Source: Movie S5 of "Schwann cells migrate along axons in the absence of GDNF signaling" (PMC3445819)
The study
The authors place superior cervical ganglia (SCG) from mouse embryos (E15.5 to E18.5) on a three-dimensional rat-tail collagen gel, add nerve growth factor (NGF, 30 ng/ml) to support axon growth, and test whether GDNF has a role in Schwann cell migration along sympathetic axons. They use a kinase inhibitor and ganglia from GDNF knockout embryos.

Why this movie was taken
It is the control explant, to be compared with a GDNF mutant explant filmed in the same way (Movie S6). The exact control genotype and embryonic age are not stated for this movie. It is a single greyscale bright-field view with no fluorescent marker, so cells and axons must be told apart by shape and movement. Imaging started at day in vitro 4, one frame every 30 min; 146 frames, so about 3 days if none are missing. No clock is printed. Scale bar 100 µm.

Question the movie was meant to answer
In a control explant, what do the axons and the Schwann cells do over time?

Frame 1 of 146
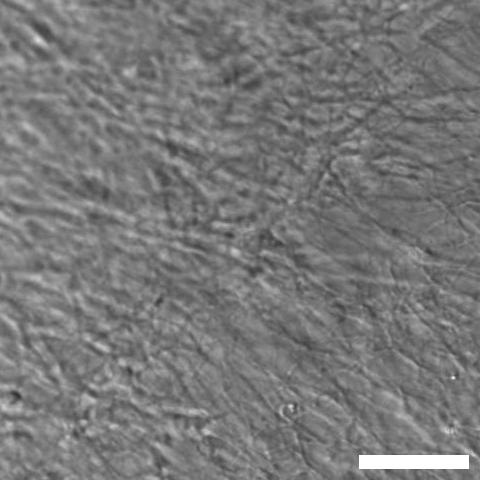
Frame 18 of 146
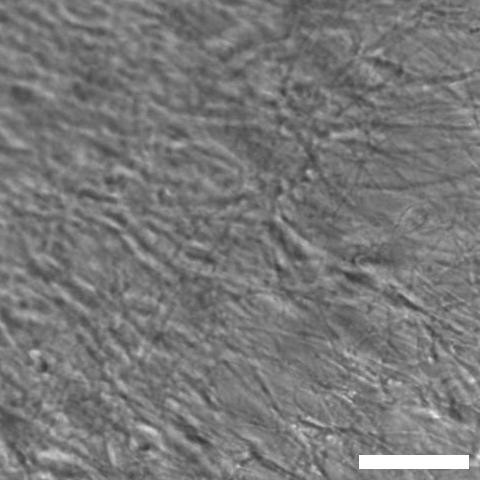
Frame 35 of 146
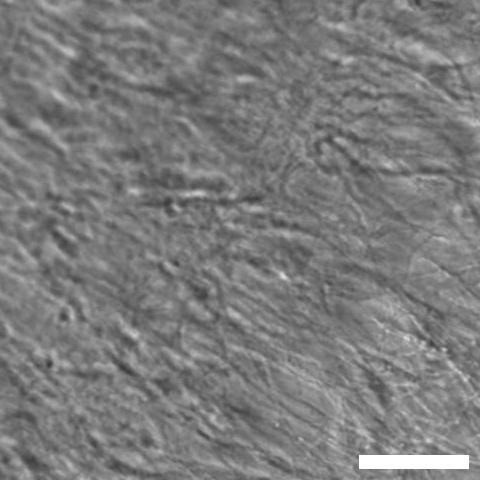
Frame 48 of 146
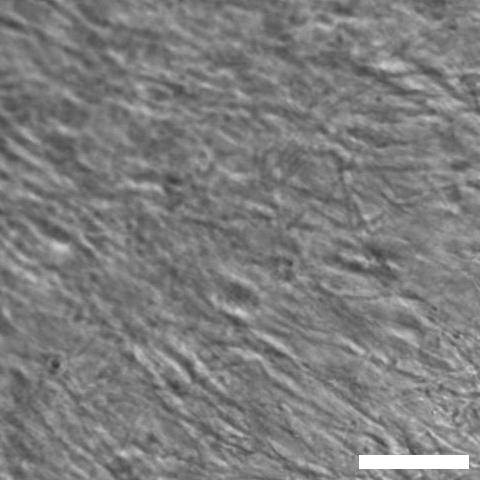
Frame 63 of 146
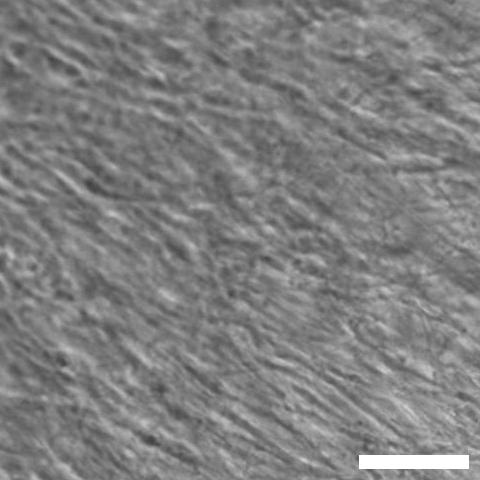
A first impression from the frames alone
A boundary of coarse, spindle-scale texture advances outward over a prebuilt axon field. Seen: at the start, thin separate axons fill the zone outside the meeting point, and a lens just outside it is almost smooth. By frames 48 to 76, short thick profiles aligned with the fibres occupy most of that area, and clear thin axons survive mainly toward the far outer corner. The earlier measurement gives a 20-25% rise at spindle width in the outer zone over the first day, with no change in the inner mat. Inference: this could be the arriving Schwann cell population, visible as a moving boundary although no single cell can be followed. It is the closest thing here to an answer about net outward spread, but division in place, axon thickening or a tilted focal plane could produce it too.

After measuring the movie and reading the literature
Blurring axon field, not a proven Schwann-cell front
In this control ganglion culture the sharp thin axons fade from the inside outward while coarser streaks strengthen, a change that focus depth in a thickening mat could produce and that cannot be read as an advancing front of Schwann cells.

Sympathetic ganglia in collagen send out axons, and Schwann cells follow them. The first reader saw coarse, spindle-sized texture replace thin axons in a control explant and proposed that this was the Schwann population arriving as a moving boundary. Depth and cell identity cannot be tested, because there is no z-stack and no marker.

The change itself is real. Fine contrast falls in 33 of 35 tiles and coarse contrast rises in 25 of 35. Thin-axon detail drops by about 30% in mid-field, and coarse contrast rises by 37-48% toward the outer corner. Shared mat motion is too small to carry the pattern.

Something does progress outward, but it is the loss of fine detail. Letting onset depend on distance improves that fit by 18%, against at most 5% in 12 null runs, and all three side-by-side strips agree in sign. The gain of coarse texture, which is what the finding claims, shows no such progression in the band where the test can detect it: 0.6%, where planted fronts give 8-23%. The other coarse band cannot decide, and it is the one with outward-ordered step times.

What the loss means is inference. Mild blurring of early frames nearly reproduces the loss in the three finest bands. In control movies S1 and S3, where cells on axons can be seen, fine contrast rises in 19 of 19 and 33 of 36 tiles; here it rises in none of 35. The coarse-to-fine ratio is not a Schwann measure, since it rises in 16 of 22 axon-filled tiles of S2, described as virtually free of migrating Schwann cells.

Several results go against a pure focus reading. S2 never shows loss of fine contrast (0 of 22). Blur cannot create the outer coarse gain, so added axons, cells or defocused phase contrast must supply it. The mutant movie S6 shows fine loss with coarse gain in 19 of 35 tiles but no outward progression of the loss, and a weak outward slope in one coarse band.

The best reading is an outgrowth thickening and shifting in depth through a fixed focal plane, about 55%; a Schwann cohort as the main cause gets about 20%. Schwann cells are surely present, as S100 and DAPI staining of such explants shows, but this texture does not report their position. The paper states only that they migrate normally in S5 and S6, and the earlier paper with this assay measured nuclei. A Sox10 or S100 reporter with an axon label, filmed in z-stacks, would decide it.

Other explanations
A. Schwann cells arriving as an outward cohort and covering the axons (first reader), about 0.20. For: cells are plentiful on axons in these explants (Fig 6 C-F, Fig 4 C,E); fine loss is progressive in S5; weak outward slope in one coarse band of S6; step-time hint. Against: no progressive coarse gain in the S5 band that has power; fine contrast falls in 33 of 35 tiles, whereas it rises in S1 and S3.
B. In-place axon addition, thickening and bundling, about 0.18 alone. For: outer coarse gain is already 1.11 at f13 and 1.20 at f21. Against: does not by itself remove fine detail.
C. Shared mat motion carrying a fixed pattern, about 0.04. Against: 18-26 px against 180 px.
D. Compression or illumination, about 0.03. Mean grey drifts 119 to 136; place dependence argues against it.

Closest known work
Nearest, opened: PMC3445819, the same movie, with the qualitative claim that Schwann cells migrate outward along axons. What it lacks is the texture change, which is all that is left as new here and is probably an imaging effect. PMC3241675 (opened by passages): same SCG/collagen assay and first-author group, Schwann colonisation of distal axons by time-lapse, distances from identified nuclei; differs in using nuclei, not bright-field texture. Abstracts only: PMC6914761 (PLP-GFP Schwann migration in a nerve gap), PMC2515305 (pelvic ganglia on collagen), PMC3522601 (single Schwann cell motility).

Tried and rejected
Threshold tracking alone was rejected as proof of a front, as a fixed gradient fading in place also moves a threshold. One frame-wide focus step was rejected from progressive fine loss. Mat transport was rejected as too small. S2 as a full negative control was rejected: it shows the ratio rise but not the loss of fine contrast. A first power test used an equal planted gain everywhere; repeating it with the measured gains showed that the 3.3-5.5 px band has no power. A first drift run failed on a software option and was redone. Single spindles could not be followed with confidence at 30 min.

